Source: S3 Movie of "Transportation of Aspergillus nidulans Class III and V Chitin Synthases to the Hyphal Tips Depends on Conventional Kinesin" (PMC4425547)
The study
The authors film GFP-tagged versions of two chitin synthases, ChsB (class III) and CsmA (class V), in living hyphae, and test what two kinesin motors, KinA (kinesin-1) and UncA (kinesin-3), do in their localization and transport.

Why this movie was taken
It is part of the basic description of where the tagged enzymes are before any kinesin is removed. It shows one hyphal tip region of strain EB-5, which has both kinesins and makes ChsB with EGFP at its N-terminus from the native chsB promoter. Cells were grown overnight on cover slips in minimal medium with glycerol. Green is GFP-ChsB, the only marker; there is no membrane, actin or microtubule label. Single panel, fluorescence microscopy with a 63x oil objective, nominally one frame every 200 ms for 30 s; the printed clock runs from 0 to about 30.2 s. Scale bar 2 µm.

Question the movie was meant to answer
Where in the hyphal tip region is GFP-ChsB found, and does its distribution change over half a minute?

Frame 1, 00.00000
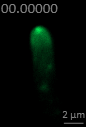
A growing Aspergillus hypha builds new wall almost entirely at its tip, and chitin synthases such as ChsB are the membrane enzymes that spin chitin into that wall. Work in filamentous fungi suggests that secretory vesicles carry them forward, with kinesins on microtubules covering the long distances and myosin on actin the last stretch. Vesicles gather just behind the apex in the Spitzenkörper before fusing, and endocytosis behind the tip can return enzyme for reuse. With KinA and UncA both present, this hypha gives the normal pattern against which motor mutants can be judged.

The cell is already strongly polarized: GFP-ChsB is concentrated in a compact spot about 0.4 µm beneath the apex, slightly to one side of the midline, probably the Spitzenkörper vesicle cluster. A weaker pool fills the apical 2 µm or so, then drops off down the hypha. It is not a sharp rim, so most of the enzyme seen here appears to be inside the cell, on vesicles too small to resolve, although out-of-focus membrane could contribute. Two faint patches, roughly 4 and 6 µm back, may be endomembrane compartments, such as Golgi or endosomes, or carriers in transit; one frame cannot show whether they move.

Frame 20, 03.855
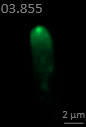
The hypha holds its ChsB distribution close to steady over these 4 s: the apical cluster stays just beneath the tip and the weaker pool behind it persists. The cluster's outline does vary, from broad or slightly lobed to more compact now, but these changes come and go and do not show net accumulation. Vesicle arrival and fusion could be balanced here, yet a steady signal cannot distinguish rapid turnover from a slowly exchanging store. Tip extension is not measurable, as expected over so few seconds.

The two subapical patches also persist, shifting only about 0.2 µm, the one near the side cortex slightly rearward and the deeper one slightly forward. Motor-driven endosomes in fungi commonly run at micrometres per second, so continuously moving carriers would have travelled much farther. That makes slow or tethered compartments, perhaps Golgi cisternae or paused endosomes, more likely than carriers in transit. Individual small vesicles could still be moving unseen within the diffuse signal.

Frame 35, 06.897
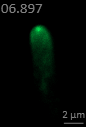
The hypha keeps its main ChsB store anchored at the apex while the enzyme behind it changes sides. The apical cluster, probably the Spitzenkörper, widens and tightens but stays just under the tip. The whole signal has faded by about a tenth, probably through bleaching, and the cluster has faded no faster than the rest, so it shows no clear loss of enzyme. About 1–2 µm back, the interior on the cluster's side dims while the opposite half brightens, so a pool that began slightly richer on the cluster's side now leans the other way. Vesicles shifting across the cell or an unlabelled organelle pushing in could each do this.

The subapical compartments change more clearly. The patch beside the side cortex slides about 0.4 µm rearward in all, at roughly 0.1 µm/s, while fading until it is no longer distinct by about 6.5 s. A fainter spot nearer the midline, about 5 µm behind the apex, strengthens as the patch disappears and forms a broken streak with the deep compartment about 1.2 µm behind it. The two briefly coexist, so the spot is probably a separate compartment rather than the patch relocated, although enzyme could have passed between them. No carrier can be followed running to the tip.

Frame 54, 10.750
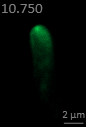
The hypha now holds its ChsB pool in a strongly lopsided pattern behind the apex. A broad band of enzyme extends from the apical cluster obliquely back toward the opposite flank, while the interior on the cluster's own side dims about 1–2 µm behind the tip, leaving a thin brighter margin along that cortex. The lean that began before 7 s has grown steadily and is most marked now. Vesicles may be following cytoskeletal tracks on one side, or an unlabelled organelle may be displacing them on the other. The margin may be ChsB in or near the plasma membrane, but without a membrane marker this stays a guess.

The cluster shifts about 0.12 µm sideways between roughly 7 and 9.5 s and stays there, perhaps a small Spitzenkörper adjustment; the tip does not visibly turn. The apex has meanwhile crept forward about 0.1 µm since the start, which fits slow extension, although stage drift could contribute. The broken streak resolves into two compartments, a compact one about 6 µm behind the apex and a fainter one about 1.1 µm ahead of it. Both hold nearly still, which favours anchored or slowly moving membranes over a departing train of carriers.

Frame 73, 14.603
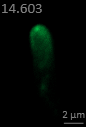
The hypha loses its lopsided pattern and spreads ChsB along both flanks, while the apical cluster, probably the Spitzenkörper, stays anchored. The band on the flank opposite the cluster briefly condenses into a patch near 12 s that disperses within about 0.6 s. The cluster-side flank then strengthens, leaving by 14.6 s a dim interior, more nearly central, about 1.5–2.5 µm behind the tip. The asymmetry was therefore transient.

An unlabelled organelle shifting toward the midline could exclude ChsB vesicles from this interior. Alternatively, more ChsB may sit at or near the side membrane, where other work in *A. nidulans* places an endocytic collar that takes up ChsB (PMC5880334). The flanks are too broad and grainy to separate membrane from cortical vesicles.

The cluster broadens and tightens without lasting gain. The deep compartment remains about 6 µm back, with a faint streak reaching forward, supporting loose anchoring rather than long-distance transport.

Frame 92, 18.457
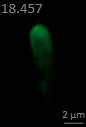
The hypha loosens its apical ChsB store: the cluster, probably the Spitzenkörper, is still compact at 16.6 s, then loses contrast from about 17.2 s and now barely stands out from a broad cap filling the first 1.2 µm or so. The cap itself stays comparatively bright, so vesicles may have spread out from the cluster into the dome. A burst of fusion could also reduce the cluster, but no sharp apical rim appears to support it. Bleaching should dim cap and cluster in proportion. The cell outline stays about as sharp as before, which argues against a large focus change, although a small cluster could still slip out of the focal plane. Earlier broadening reversed within seconds, so lasting loss is not established.

Behind the cap, the interior remains dimmer and both flanks persist, though less distinctly, with the cluster-side flank gaining. The deep compartment stays about 6 µm back, fainter and more diffuse, and the weaker one holds its place about 1.2 µm ahead of it, so neither is departing for the tip. The apex has by now advanced about 0.16 µm, slowly and steadily, as expected of extension, though drift along the hypha would look the same.

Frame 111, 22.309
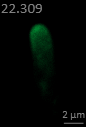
The hypha swings its ChsB pool over to the cluster's side while the apical store regathers only briefly. The cluster, probably the Spitzenkörper, stands out just beneath the apex again by 19–20 s, less sharply than before it loosened, and from about 20.7 s is mostly broad. Loosening is therefore reversible and does not need a burst of fusion to explain it, but the store has not yet settled back into a compact form.

Behind the cap, ChsB gathers into a patch on the opposite flank about 2.2 µm back near 19.7 s, spreads by 20.3 s and is indistinct by 21.1 s, much like the patch near 12 s. The opposite side of the cap then loses signal while the cluster-side flank brightens to about 2.8 µm back. By 22.3 s the lean is the reverse of the one near 10.7 s. Vesicles or a small endosome passing through focus could explain the patch, and an unlabelled organelle moving across the cell could explain the swing. Endocytic recycling is possible, but no movement between flanks can be traced. The deep compartment holds about 6 µm back, consistent with anchoring.

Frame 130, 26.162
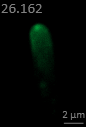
The hypha condenses its apical ChsB store again. The enzyme stays spread through a broad cap until about 24.3 s, then draws into a spot by 24.9 s that is bright and compact by 25.6 s and still about 0.4 µm beneath the apex at 26.2 s. The surrounding cap dims slightly as the spot brightens, so vesicles already in the dome have probably regrouped in the Spitzenkörper, although new arrivals or a return to focus could contribute. The cluster re-forms about 0.1 µm nearer the midline than before it loosened, and by 26.2 s is edging back off-centre. Something, perhaps actin and polarity proteins, may mark a zone beneath the apex, but the exact site is not fixed.

The cluster-side flank keeps a brighter band reaching about 2.5 µm back, so the lean toward that side persists. No enzyme can be traced from it into the cluster. The deep compartment stays about 6 µm back, tightening from a streak into a spot with a faint tail behind it, again deforming without travelling relative to the tip. The apex is now about 0.23 µm ahead of where it began.

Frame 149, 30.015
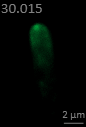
The hypha keeps its ChsB store at the apex to the end, now without the loosening seen earlier. The cluster, probably the Spitzenkörper, draws out slightly rearward near 28.8 s, then is compact again on the off-centre side.

Behind it, the pool splits along the hypha. From about 28.8 s a faint, elongated patch emerges near the midline about 3.5 µm back, set off by 30 s from the apical pool by a dimmer zone. It brightens in place rather than arriving from either end, so an endomembrane compartment may have entered focus, or an unlabelled organelle may exclude ChsB from the gap. The deep compartment stays about 6 µm back, alternating between streak and spot.

Over half a minute, then, the overall tip gradient holds while ChsB rearranges locally and the apex moves forward about 0.24 µm, or roughly 0.5 µm/min if drift is small. That fits continual delivery and recycling at a slowly growing tip, but neither flux nor any kinesin's role is shown, because no carrier can be followed to the apex.

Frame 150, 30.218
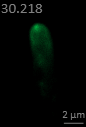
The hypha keeps its ChsB distribution essentially unchanged over this last 0.2 s. The apical cluster, probably the Spitzenkörper, looks slightly tighter at the same off-centre site, and the flanks stand out a little more from the dim interior, but both differences are within the flicker between neighbouring frames.

The midline patch about 3.5 µm back and the deep compartment about 6 µm back also hold their places. A carrier running at the micrometre-per-second speeds known for fungal motors would cover a few tenths of a micrometre between frames, so neither behaves like one in steady transit. Small, dim vesicles could still make such runs unseen within the diffuse pool.

The movie therefore ends with ChsB still concentrated just beneath the apex, the normal pattern for comparison with kinesin mutants.

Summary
The hypha concentrates ChsB where it builds wall, keeping a cluster, probably the Spitzenkörper vesicle store, about 0.4 µm beneath the apex. A weaker pool fills the first 2 µm or so and continues more dimly to about 4.4 µm. The cluster is compact until about 16.6 s, loosens into a broad cap at 17–18.5 s, partly regathers at 19–20 s, broadens again, and is compact from about 25 s to the end. Behind it, the pool swings from side to side. It leans slightly toward the cluster's side at first, toward the opposite flank by 7 s and most strongly near 10.7 s, and is balanced around a dim interior near 14.6 s. From about 20.5 s it leans to the cluster's side. A patch beside the side cortex slides slowly rearward and fades by 6.5 s, while the deep compartment changes shape about 6 µm back.

The apex advances about 0.24 µm, or roughly 0.5 µm/min, and the cluster moves with it, although drift along the hypha could contribute. The total signal falls by about a third, probably by bleaching, so net gain or loss of enzyme cannot be read from brightness. In other work, ChsB is kept at the tip by delivery, endocytic uptake behind the apex and return through the trans-Golgi network (PMC5880334); those steps are not visible here.

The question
GFP-ChsB is found mainly in a subapical cluster, with a weaker apical pool, fainter signal along the flanks and dim patches farther back. Its overall gradient persists for half a minute, while its local arrangement fluctuates within seconds.

The movie answers location clearly: the frames at 0, 6.897, 26.162 and 30.218 s show the cluster. It answers change partly: 18.457 s shows the loosening, 26.162 s a compact cluster again, and 10.750 and 22.309 s the opposite leans. Focus and bleaching limit the reading of brightness. Without other markers, plasma membrane cannot be separated from cortical vesicles, nor the Spitzenkörper confirmed. One hypha with both motors, and no carrier traceable to the apex, cannot reveal transport routes or kinesin roles.

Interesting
1. The cluster loosens and regroups within seconds, while the cell outline stays about as sharp. In *Botrytis*, a tagged class III chitin synthase pulses at Spitzenkörper-bearing tips with periods of about 31–65 s, independently of movement in depth (PMC12704382); half a minute is too short to test for such a rhythm here. Confidence is moderate that the change is real, low on its cause, perhaps a flexible actin-based scaffold. Fast z-stacks over several minutes with an actin or Spitzenkörper marker, and mild actin disruption, would test this.

2. Between 0 and 30 s the cluster shifts about 0.2 µm sideways, with a partial return toward the midline at 22–26 s, and the apex appears to lean the same way while the side walls barely move. The Spitzenkörper may be steering growth, as proposed in other fungi, although in *Candida* its position did not reliably predict direction (PMC4371639). Confidence is low to moderate. Several minutes of imaging with a wall label and fixed reference beads would show whether cluster shifts precede turns.

3. The deep compartment stays about 6 µm behind the advancing tip, and a weaker one about 5 µm back lasts from roughly 7 to 20 s. Neither behaves like a fast carrier. Internal ChsB spots in *A. nidulans* are mostly trans-Golgi cisternae, brightest near the tip (PMC5880334), so that is the likeliest identity. Confidence in persistence is fairly high, in identity moderate to low. Golgi and endosome markers, with photobleaching of each compartment, would test identity and exchange.

